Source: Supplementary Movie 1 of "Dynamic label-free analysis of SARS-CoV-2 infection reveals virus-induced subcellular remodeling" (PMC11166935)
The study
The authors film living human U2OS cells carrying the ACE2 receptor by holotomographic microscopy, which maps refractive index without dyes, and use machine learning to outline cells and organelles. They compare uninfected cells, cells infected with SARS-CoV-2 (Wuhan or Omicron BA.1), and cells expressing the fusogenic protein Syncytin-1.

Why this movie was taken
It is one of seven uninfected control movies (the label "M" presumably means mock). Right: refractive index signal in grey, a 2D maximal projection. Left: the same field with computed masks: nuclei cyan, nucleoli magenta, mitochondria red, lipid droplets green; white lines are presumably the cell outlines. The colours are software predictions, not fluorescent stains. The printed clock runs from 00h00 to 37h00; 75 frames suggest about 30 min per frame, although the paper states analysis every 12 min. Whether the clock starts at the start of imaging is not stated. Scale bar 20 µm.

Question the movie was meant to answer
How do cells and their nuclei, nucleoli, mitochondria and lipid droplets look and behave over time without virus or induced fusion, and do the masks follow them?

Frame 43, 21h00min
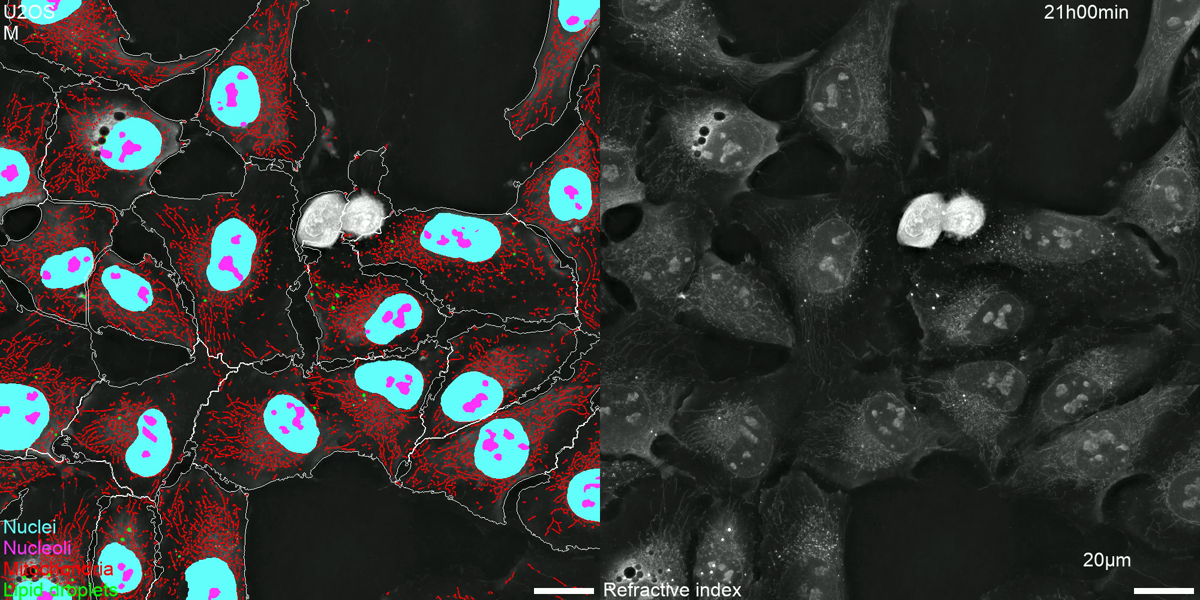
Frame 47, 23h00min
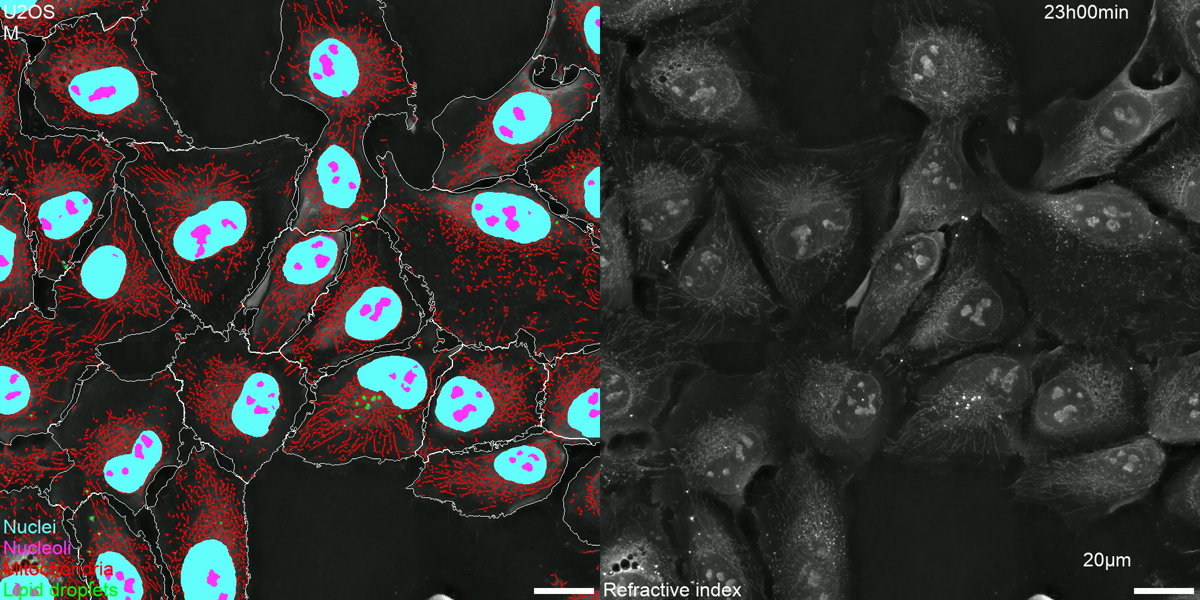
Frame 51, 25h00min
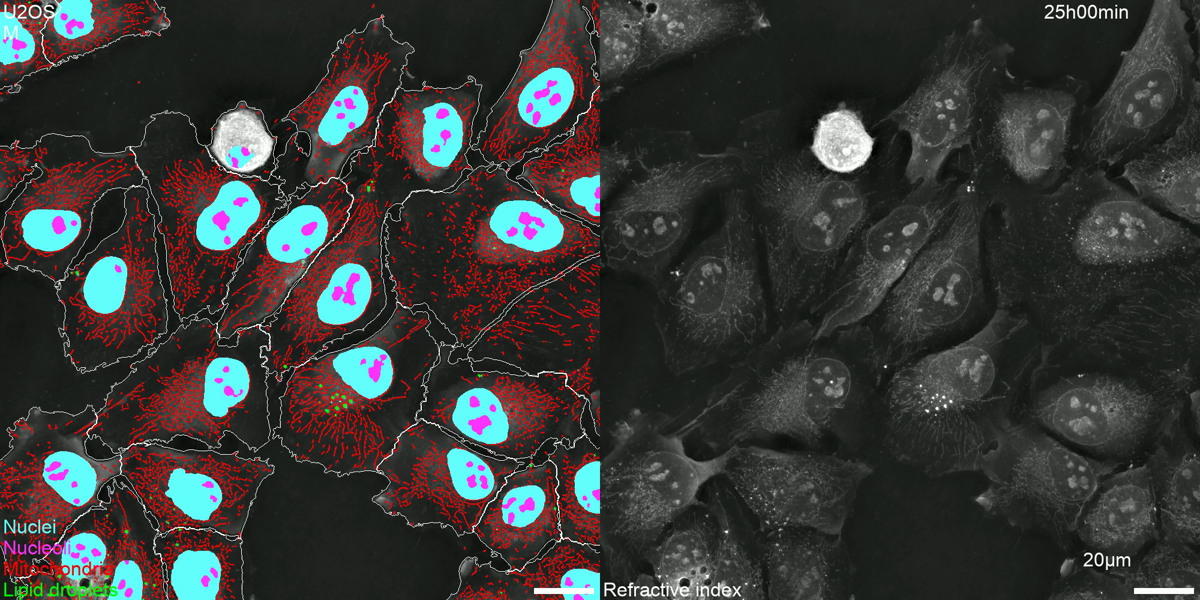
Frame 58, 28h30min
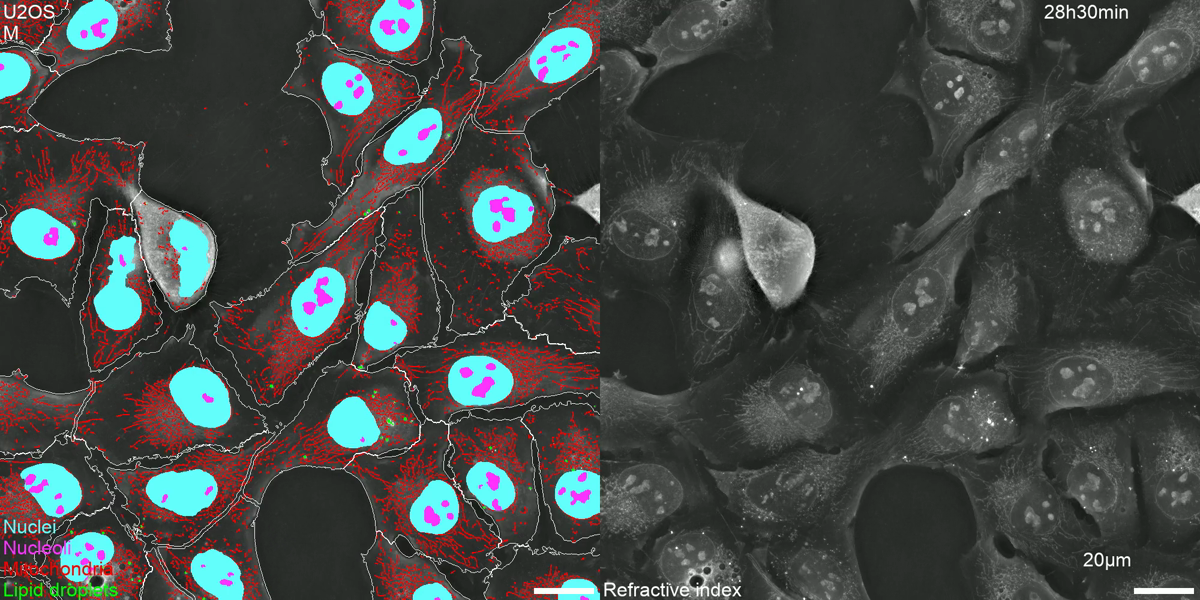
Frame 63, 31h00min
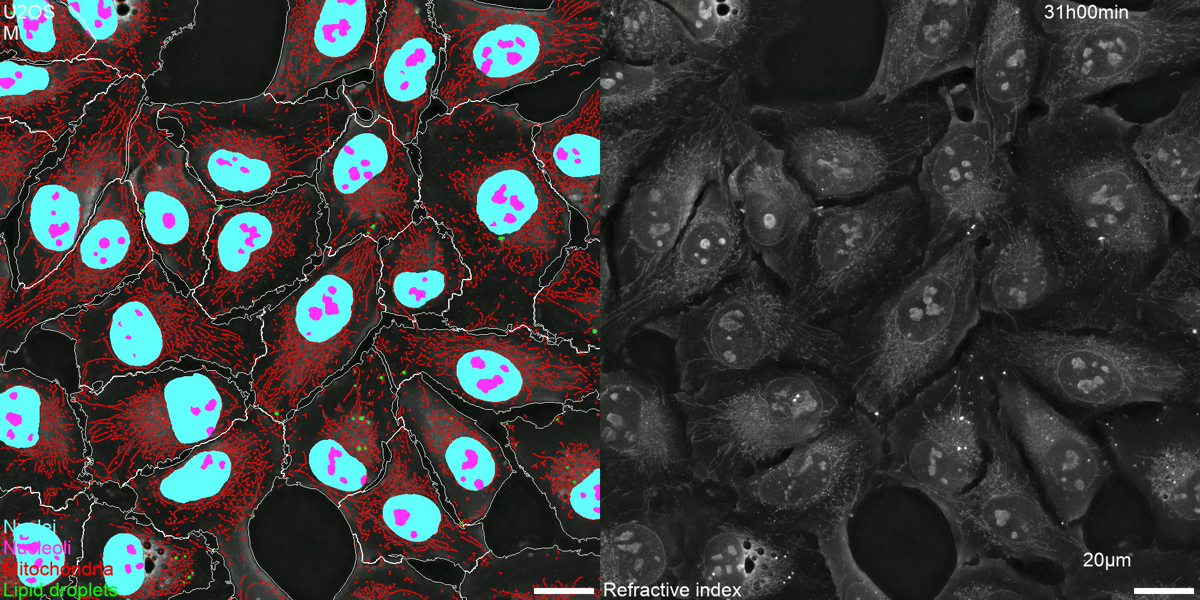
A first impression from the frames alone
A cell stays rounded for about five hours, appears to rebuild two nuclei while round, and spreads only when its neighbour divides. Seen: other mitotic cells in this field usually go from sphere to flat daughters within about an hour. This one is a sphere at 24h00, shows two nucleus-like domains at 25h30, extrudes a ragged lobe at 26h00, is a smaller smooth ball at 27h00, and is most simply the source of two flat single-nucleus cells by 30h00. Known: nuclear reassembly and respreading normally run together as cells leave mitosis. Inference: the nuclear and adhesive parts of mitotic exit may be uncoupled here, with spreading waiting for free substrate. Late cytokinesis of a binucleate cell is the main alternative. Identity across the blurred frames around 28h30 is likely but not certain.

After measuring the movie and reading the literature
Newborn cells stay balled up against a neighbour
In two events from five uninfected movies, a dividing cell rebuilt its nuclei on time but its daughters stayed balled up against a neighbour for hours, flattening in the same hour as that neighbour divided; whether the neighbour caused this is untested.

What could not be tested comes first: without the 3D stacks, nobody can say whether the rounded pair sat on top of its neighbour, whether a membrane already divided it, or whether the neighbour released it.

What is seen is one clear event in this movie. At 23h30 the mother is flat, with one nucleus. By 24h00 she is a sphere, with retraction fibres left in her footprint. Nucleoli return at 25h00, and at 25h30 two nuclear zones, each with two nucleoli, lie inside one round outline. Mitosis was therefore over about an hour after rounding. Yet the body stayed round until 29h00, pushing out and withdrawing lobes. Of ten bright round tracks the other nine last 30-90 minutes; this one was tracked for 270. It drifted from 45 µm to about 18 µm from a flat neighbour's nucleus by 27h30, and at 28h00 overlay it. The neighbour rounded at 28h30 and had two daughters at 29h00; at 29h30 the ball was flat with two nuclei, soon two cells.

One of four other uninfected movies repeats it. In Movie 5 a cell rounds at 5h24, shows nucleoli by about 6h12, stays thick for over three hours, and flattens by 10h00 as the adjacent cell divides. A dying ball in Movie 4 looks different: it blebs, shrinks and never respreads.

So nuclear rebuilding ran hours ahead of full spreading in 2 of 2 live events. That part stands. A neighbour trigger is weaker. The hourly chance that a touching cell divides is about 3-13%, and the match was noticed afterwards. In Movie 5 the pair's area grew from 255 to 457 µm² before the neighbour rounded, and bare substrate lay beside it. Gradual recovery of grip is at least as likely.

The nearest known work holds fibroblasts in suspension: nuclei divide, abscission fails, and replated cells pull apart. Retraction fibres guide respreading, and mitotic cells cling more to neighbours. What remains is a spontaneous case in ordinary culture, with a suggestive but untested link to a neighbour's division. 

The source paper does not report it in the passages searched, in Figs 1-4 and 7, or in the supplement page viewed. Fig. 7 also cites Movie 20 as infected, against its caption, so it was not used as a control.

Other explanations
1. Division incomplete while round, finished by traction after reattachment (cytofission). For: two nuclei in one round outline at 25h30, one bright body with two nuclei at 29h30, separation only after flattening. Against: a projection cannot show a membrane between stacked daughters. Compatible with the best reading; 0.3.
2. Gradual recovery of adhesion, the neighbour's division being a coincidence. For: Movie 5 area rises beforehand; lobes appear at 26h00 and 28h00 here; base rate 3-13% per hour. Against: both events end abruptly in that hour. 0.5.
3. Sphere died and the later cells came from elsewhere. Against: nucleoli, active lobes, no steady shrinkage, two nuclei appearing where the 29h00 ball lay. Control: the Movie 4 dying ball blebs, falls from 2421 to 1065 px and never respreads. 0.05.
4. Mitosis lasting until 29h00. Against: two nucleolated nuclei at 25h30. 0.02.
5. Interphase rounding without mitosis. For: no metaphase plate was caught here. Against: one nucleus before, two after. 0.04.
6. Identity switch at 28h30. 0.05.

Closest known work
Nearest: PMC5823655 (opened). Human BJ fibroblasts held in suspension after mitosis divide their nuclei without abscission and, once replated on fibronectin, mostly separate by tension. Same: nuclear division without spreading, separation after reattachment. Different: imposed suspension, non-transformed cells, no neighbour.
PMC6702736 (opened): same group; detached cells enter G1 still joined and split on re-adhesion; Ras-transformed cells can divide detached.
PMC7614879 (opened): retraction fibres guide respreading; Ras severs them and causes out-of-plane division. It reports faster, not delayed, respreading.
PMC10104879 (opened): mitotic cells hold matrix less and neighbours more strongly; no hours-long delay in the passages read.
PMC10165398, PMC5505699: search abstracts only.
Left as new: spontaneous occurrence in an ordinary culture, and its timing with a neighbour's division in 2 events.

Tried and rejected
Shrinkage as a sign of death: diameter fluctuates. Brightness as dry mass: saturated, changing background. A first crop of the Movie 5 event used wrong coordinates and caught a normal division instead (round 9h00, flat two-nucleus pair by about 9h48), kept as a timing control. Long bright tracks in Movie 2 and the Movie 3 track inspected are vacuole rims. The five longest bright tracks in Movie 20 are lipid-droplet clusters in syncytia, not round cells. Automatic base rates undercount, since 30-min frames miss divisions; the 24-h doubling figure is an assumption. Edge tracks left out of duration counts.

